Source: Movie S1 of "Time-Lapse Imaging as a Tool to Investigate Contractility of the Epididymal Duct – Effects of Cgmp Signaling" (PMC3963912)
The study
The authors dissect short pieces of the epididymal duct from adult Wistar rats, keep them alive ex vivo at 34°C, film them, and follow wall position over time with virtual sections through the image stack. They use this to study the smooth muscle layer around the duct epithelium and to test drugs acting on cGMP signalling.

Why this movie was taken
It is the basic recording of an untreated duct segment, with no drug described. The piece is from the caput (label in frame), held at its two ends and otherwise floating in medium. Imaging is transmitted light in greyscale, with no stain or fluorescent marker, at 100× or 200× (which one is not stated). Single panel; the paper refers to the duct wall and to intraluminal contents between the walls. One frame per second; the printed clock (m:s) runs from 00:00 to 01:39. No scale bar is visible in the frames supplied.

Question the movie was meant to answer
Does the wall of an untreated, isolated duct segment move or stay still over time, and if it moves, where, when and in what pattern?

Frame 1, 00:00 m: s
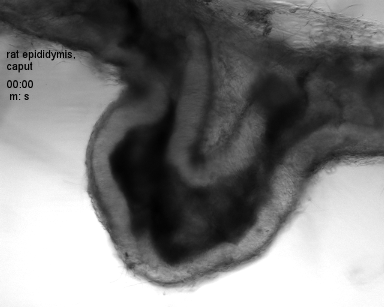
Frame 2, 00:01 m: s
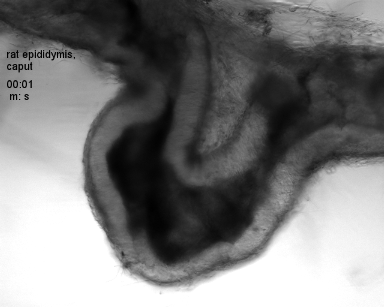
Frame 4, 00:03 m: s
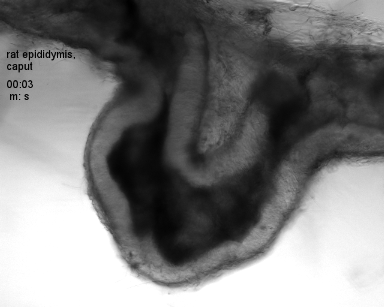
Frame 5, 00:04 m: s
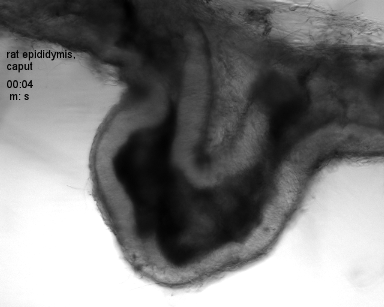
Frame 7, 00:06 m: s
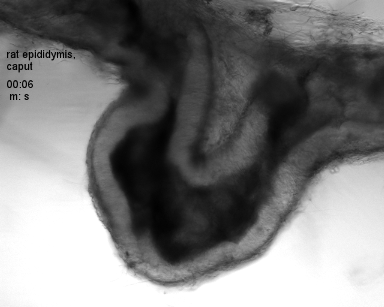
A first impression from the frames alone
The loop probably rolls or tilts out of plane with every contraction wave, as well as swinging. Seen: the dark surface mark is crisp and black when the loop lies toward the descending limb (frames 1, 20, 29, 40, 51, 80, 88, 97). It is faint or smeared when the loop is retracted (frames 12, 49, 66, 77, 83, 91). The filament higher on the outer wall is easier to see in several retracted frames (37, 43, 60, 83, 91), roughly the opposite phase. Inference: the two landmarks move in and out of focus alternately, so the tube twists about its axis or tilts in depth each cycle. Oblique or helical smooth muscle, or contraction of one side of a tethered bend, could cause this. The notes treat the motion as planar swing plus narrowing. If the tube rolls, part of the lumen narrowing of a few percent could be a changed optical section and not circumferential shortening.

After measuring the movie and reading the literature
Duct loop shifts in depth each beat
In one movie of rat epididymal duct, all 15 beats change which surface details are in focus, so this free loop moves in depth as well as sideways; whether it shifts, tilts or slightly rolls cannot be settled from this recording.

What cannot be tested comes first: depth was not recorded, so shift, tilt and roll cannot be told apart directly, and the clear effect is seen in one loop in one movie, with 0 clear repeats in 3 others.

A short piece of epididymal duct, pinned at its ends and otherwise floating, beats spontaneously. The first reader noticed that two surface details sharpen and fade alternately as the loop swings. That is right. The dark mark near the tip is sharper when the loop lies towards the descending limb in 15 of 15 cycles, and the filament higher up is sharper when the loop is retracted in 15 of 15, without overlap between phases. Slow frames follow the same curve and speed does not predict sharpness, so it is not motion blur. Pinned tissue keeps its sharpness on the raw frames, although registration adds a small false cycle there. The upper outer limb wall and the tip rim change in opposite directions, and inside the bend one layer is visibly exchanged for another. These places must change depth relative to the focal plane. Matching the blur suggests roughly 8 um (inferred).

The best reading is that the untethered loop shifts or tilts in depth with each beat. The roll test is ambiguous. If roll alone caused the focus change, the mark should slide about 3 px against the outline; no cycle reaches 2 px. Yet at the outermost brightness threshold, where the synthetic control works best, the mark moves 1.0 px outwards in 15 of 15 cycles, and an earlier version of the measurement gave the opposite sign. A change of outline focus or a roll of about 2 degrees would both fit. Nothing here tests helical or oblique muscle.

The faster movie of the same experiment counts against generality: with half the swing, mark sharpness hardly cycles over 4 beats. In another duct 1 of 3 wall patches follows contraction, and the relation is lost under sildenafil. The last movie was not readable.

The source paper does not mention depth motion; its Fig 1 reads the spikes as movement with diameter change. Its contraction counts should be unaffected (inference). Out-of-plane motion on contraction is already noted in mouse vas deferens. What is left as new is a measured, beat-locked case in one epididymal loop: a caution for reading diameter or wall thickness from one focal plane of a floating segment. Two focal planes recorded together would settle shift against roll.

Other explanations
1. Roll about the tube's own axis as a substantial part, about 25%. The mark sits about 8 px inside the outline of a tube 111-114 px across. If roll alone gave about 5 px of depth change, the mark should slide about 3 px relative to the outline. Per cycle, crest minus trough is -0.01, -0.25, -0.40, -0.71 and -1.03 px from innermost to outermost threshold; at the outermost it is below zero in 15/15, and 0/15 cycles reach 2 px at any threshold. Synthetic slides of 3 px are recovered as 2.5-2.7 px at the outermost threshold, but inward slides are badly under-read at the inner ones. My earlier phase-mean version gave the opposite sign, +0.2 to +1.2 px, so the sign depends on line and reference. The threshold dependence fits an outline coming into focus, but a real slide of about 1 px, roughly 2 degrees, fits too. Pure roll is disfavoured; part roll is not excluded.
2. Motion blur, under 3%: checks.
3. Stage, focus or compression, under 3%: pinned tissue unchanged on raw frames.
4. Tissue compaction at the mark, under 5%: cannot explain the free filament.
5. Fluid drag on the filament alone: possible for the filament (sharper in the fast stroke, 3.11 against 1.82), not for the mark.

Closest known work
PMC13578819 (opened at search terms), nearest: mouse vas deferens; contraction after phenylephrine caused substantial out-of-plane motion that hindered two-photon imaging. Same: contraction carries a male duct out of the focal plane. New here: spontaneous beats of an epididymal loop, 15/15 phase-locked, with different parts coming into focus in opposite phases, in one loop.
PMC3963912 (opened, source): same movie, in-plane spikes and peristalsis only.
PMC3765674 (opened): same group's video microscopy abstract; no depth motion.
PMC3897663 (opened at search terms): ureter muscle orientation, helical fibres disputed; no twisting in the passages returned.
PMC7187339 (not opened, search result): review of motion artefacts in intravital microscopy.

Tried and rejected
Rejected: motion blur and whole-field refocus. Dropped: Gaussian width of the mark as a size measure, contaminated by the neighbouring blob; lumen-edge sharpness, which depends on speed (rho -0.65); per-pixel map inside the dark lumen, noise. Withdrawn: my first statement that mark-to-outline distance bounds roll cleanly; the per-cycle repeat changed sign and is threshold-dependent. Unreadable: S4, and S3 with noradrenaline. Not settled: how much of the few percent lumen narrowing is an optical-section effect; wall thickness at the mark reads 33.3 deflected and 34.3 px retracted, which focus could also produce.

